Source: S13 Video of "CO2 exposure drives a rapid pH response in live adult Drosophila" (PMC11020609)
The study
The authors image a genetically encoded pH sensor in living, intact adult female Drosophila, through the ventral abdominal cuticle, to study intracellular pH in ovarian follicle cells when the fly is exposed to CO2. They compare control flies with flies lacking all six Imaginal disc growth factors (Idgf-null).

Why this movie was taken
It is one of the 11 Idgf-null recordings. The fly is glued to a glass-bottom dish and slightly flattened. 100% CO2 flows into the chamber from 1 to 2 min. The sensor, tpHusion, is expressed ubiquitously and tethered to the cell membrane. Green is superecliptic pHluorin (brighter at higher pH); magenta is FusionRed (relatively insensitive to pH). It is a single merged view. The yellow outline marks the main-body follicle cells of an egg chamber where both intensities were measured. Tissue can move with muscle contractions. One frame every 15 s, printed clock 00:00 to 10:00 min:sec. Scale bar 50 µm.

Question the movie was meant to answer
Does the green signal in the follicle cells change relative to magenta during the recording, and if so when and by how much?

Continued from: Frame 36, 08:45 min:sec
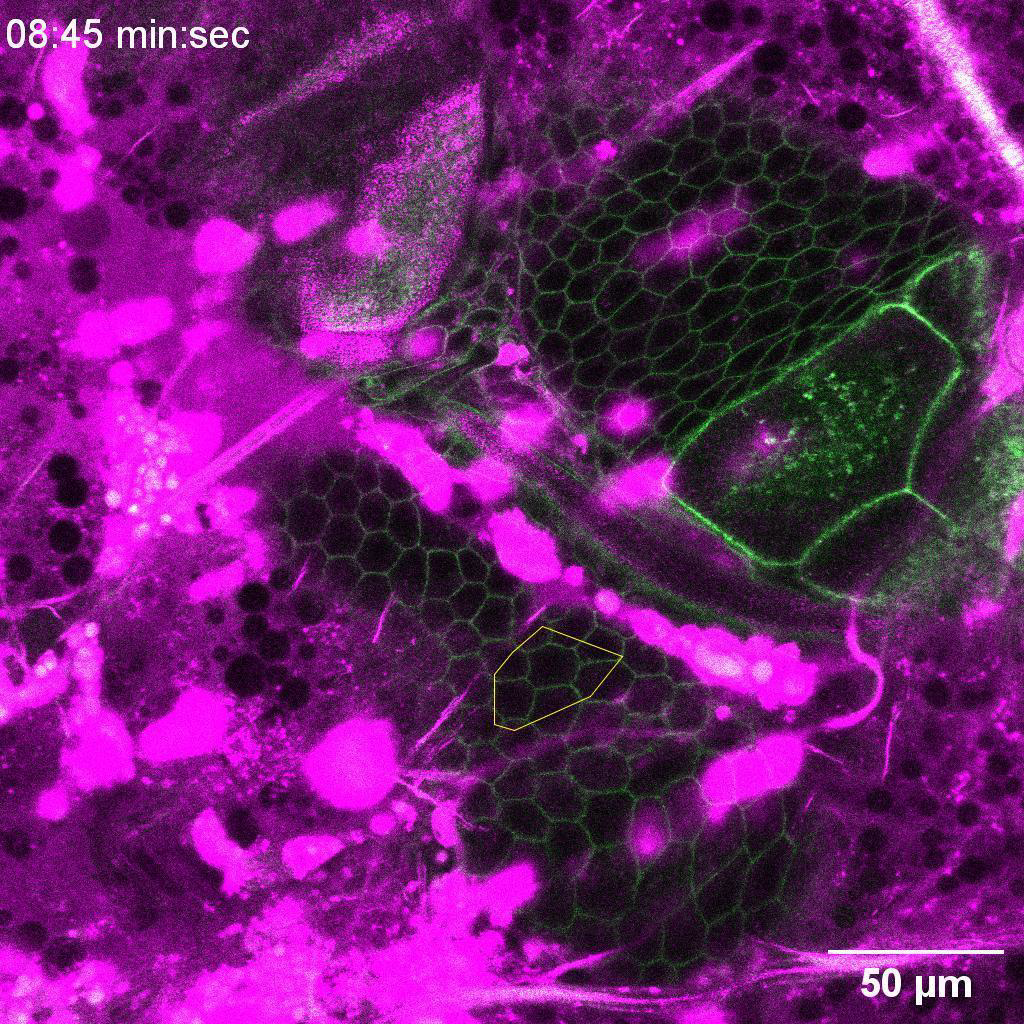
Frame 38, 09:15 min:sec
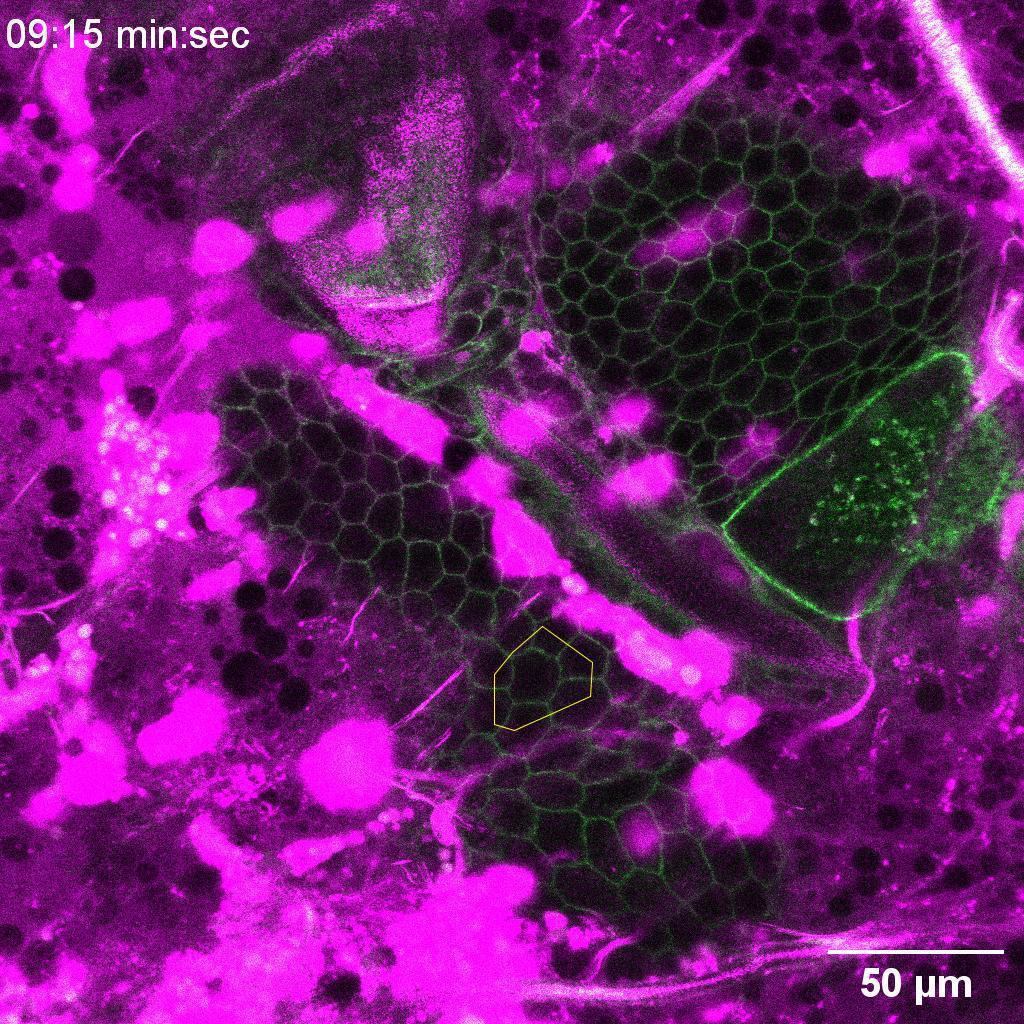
Ovarian muscle pulls the two egg chambers past each other, while the follicle cells hold their recovered pH. Nearly all the movement falls in the first 15 s: the FusionRed-rich bodies beside the outlined sheet slide by roughly 20 µm, and the second chamber's germline compartment shifts about as far in a largely opposite direction. By 09:15 they have almost settled, while the body-wall fibre stays nearly in place, as expected for a local contraction followed by a pause.

The outlined sheet's upper patch widens into a broad face-on mesh, reversing the narrowing at 08:45. PHluorin along the borders of both chambers stays similar relative to FusionRed, although the upper patch is slightly greyer than the second chamber's mesh, and the outline still samples only a few cells. The tilt explanation for the earlier dimming remains likelier than renewed acidification.

The germline junctions leave the plane and follicular mesh covers part of the compartment's former site, so the second chamber has probably rolled. The granular haze beyond it again looks like a grazed neighbour.

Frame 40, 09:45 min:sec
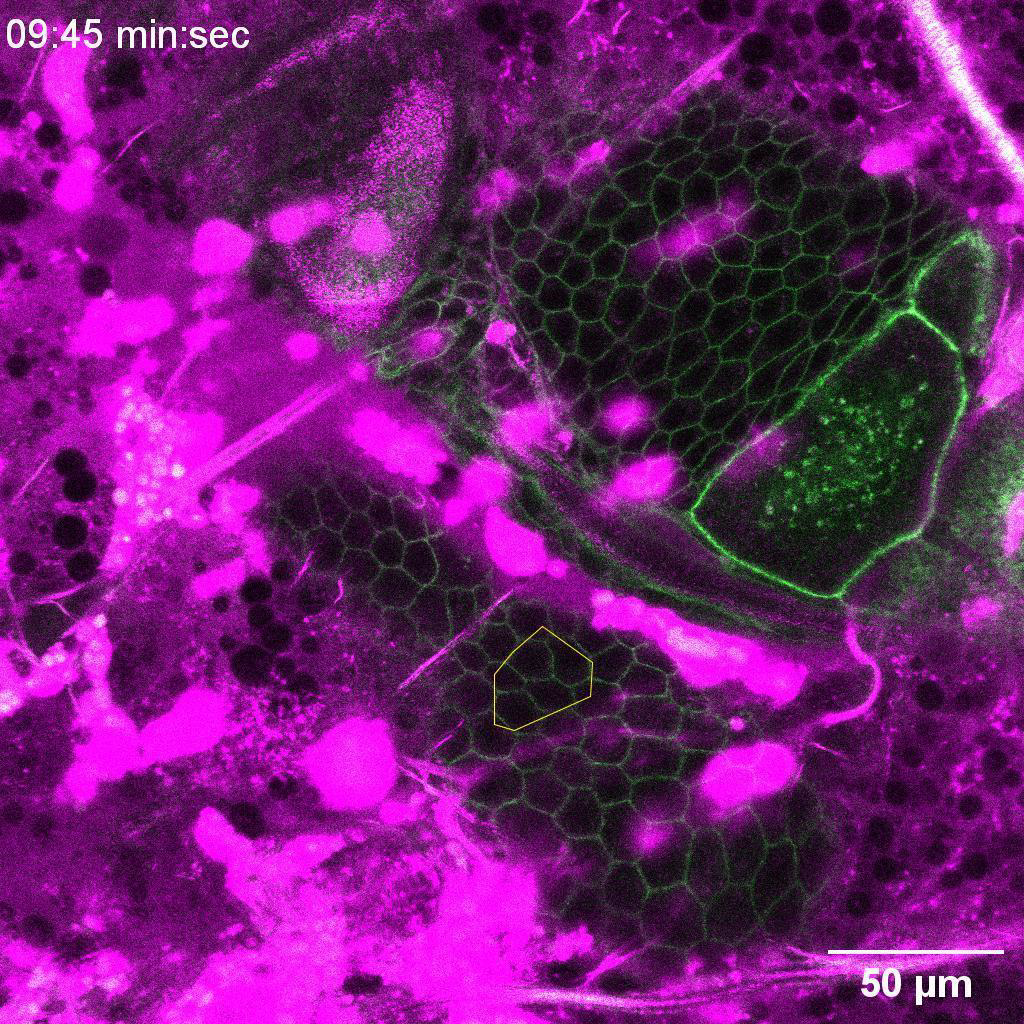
Ovarian muscle swings the two egg chambers back the other way, while the follicle cells show no clear change in pH. The first 15 s bring only modest shifts. By 09:45 the FusionRed-rich bodies beside the outlined sheet have slid about 15 µm, and the second chamber about 10 µm in a largely opposite direction, while the body-wall fibre hardly moves. The germline junctions return and the outlined sheet's upper patch narrows again, much as at 08:45, so contraction and relaxation are probably rolling the chambers back and forth.

The outlined cells now form a nearly continuous mesh with the sheet below, again arguing against tearing. Their pHluorin borders remain visible, and the second chamber's are about as green as before; the fainter upper patch is probably tilted. The unchanged outline now samples a shifted set of cells.

The germline compartment again shares borders with neighbours at several corners, supporting nurse cells; its fuller boundary reflects the roll, not rising pH.

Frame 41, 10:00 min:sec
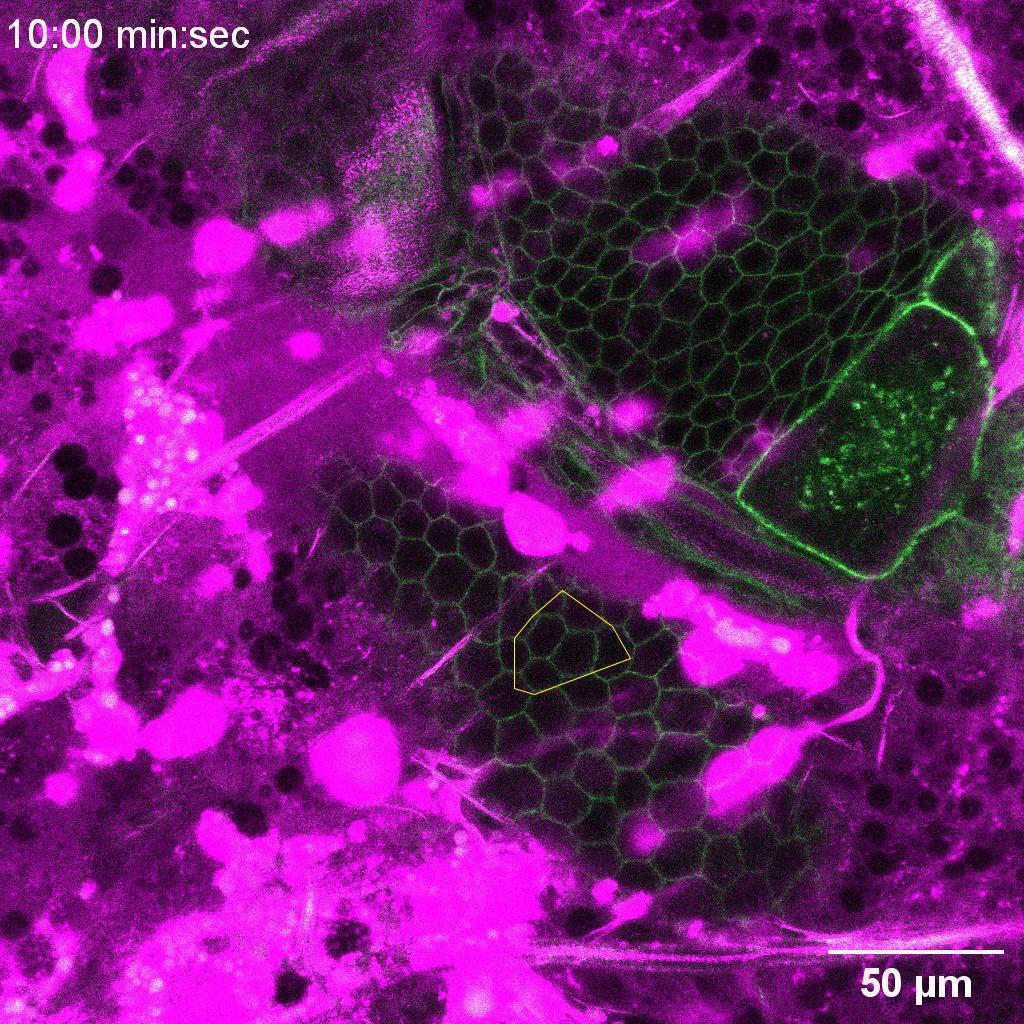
Ovarian muscle moves the egg chambers once more, and the follicle cells end the recording at their recovered pH. This time both chambers shift largely the same way, by roughly 10-15 µm, and the chain of FusionRed-rich bodies between them moves up to about 18 µm. The lower fibre also rises by about 10 µm while the upper body-wall fibre stays put, so the pull reaches beyond the ovary but is not a shift of the whole fly.

The outlined sheet's upper patch turns face-on again and its borders sharpen, supporting tilt as the cause of its earlier faintness. The second chamber exposes more follicle cells at its edge as it rolls; its germline puncta look streaked, probably by motion during the scan.

Overall, these Idgf-null cells acidified within about 15 s of CO2 onset, neared the sensor's floor by 01:45, and began recovering by about 02:30. The outlined cells regained their starting ratio near 05:00 and levelled off about 06:00; the second chamber took about a minute longer and crept up slightly to the end. Acid clearance therefore does not strictly require Idgfs; any effect on rate needs grouped controls.

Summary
Follicle cells wrap each egg chamber in a tight epithelial sheet, and membrane-tethered tpHusion reports the pH of their cytosol. Before CO2 (00:00-00:45), pHluorin marked the cell borders steadily while muscle contractions shifted the ovary. At 01:00 the outlined borders dimmed in both sensors, probably by tilt; by 01:15 pHluorin had clearly fallen relative to FusionRed in both egg chambers. CO2 probably entered through tracheae and haemolymph and hydrated to carbonic acid, releasing protons faster than the cells could buffer or extrude them. PHluorin was barely detectable from 01:45 to 02:00 and began rising by 02:15-02:30, only 15-30 s after the gas ended, a lag that probably reflects flushing. Tissue movement nearly stopped from about 01:45 to 02:45. The outlined cells regained their starting ratio near 05:00 and levelled off about 06:00; the second chamber lagged by about a minute and crept upward to the end. CO2 washout probably drove this, with possible help from acid extruders. Contractions returned by 03:00 and rolled the chambers until 10:00, without convincing re-acidification. Follicle cells lacking Idgfs can therefore clear an acid load.

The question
Yes: pHluorin in the follicle cells fell relative to FusionRed, then recovered. In the displayed images, the border ratio fell to roughly half of baseline by 01:15 and about a quarter by 01:45-02:00; pHluorin alone lost about 80-85%. The ratio was still below half at 03:00, about 85% (outlined cells) and 70% (second chamber) at 04:15, and back at baseline near 05:00 and 06:00 respectively. From 08:15 to 10:00 it lay about 20% above baseline, but pHluorin itself had returned only to about its starting strength. These values are uncalibrated, and the outline samples different cells as the sheet tilts. Two control flies from the same study (S1, S5) show the same sequence: a fall by 01:15, a low point near 02:00, and a rise under way by 02:30. No gross Idgf effect is therefore apparent here, but comparing rates or extent needs all the recordings.

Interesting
1. The probable germline, with several large cells meeting at junctions like nurse cells, was brighter than the follicle cells but lost and regained pHluorin by similar fractions at similar times. This suggests more sensor or a higher resting ratio rather than slower acidification or faster recovery. Confidence is moderate, because the chamber rolled. Calibrated ratios in germline-specific and follicle-specific sensor lines, at fixed depth, would test this.

2. Muscle still moved tissue by about 25 µm up to 01:15, when follicle cells were already acidifying, and movement resumed by 03:00 while their ratio was below half of baseline. Muscle activity therefore may not follow follicle-cell pH closely; CO2 could act through nerves or muscle acidification. Movement also dipped near 02:00 in controls S1 and S5, so the quiet does not depend on losing Idgfs. Confidence in the transient quiet is good. Imaging muscle calcium and pH together, with nitrogen as an anoxia control, would test the cause.

3. The ratio ends above its starting value in both chambers. This could be an alkaline overshoot from continued acid extrusion, but weaker FusionRed accounts for much of it, so bleaching or depth could explain it; control S1 also ended slightly above its start. Confidence in an overshoot is low. Ratio measurements through z-stacks, with a no-CO2 bleaching control and with extruder inhibition, would test it.

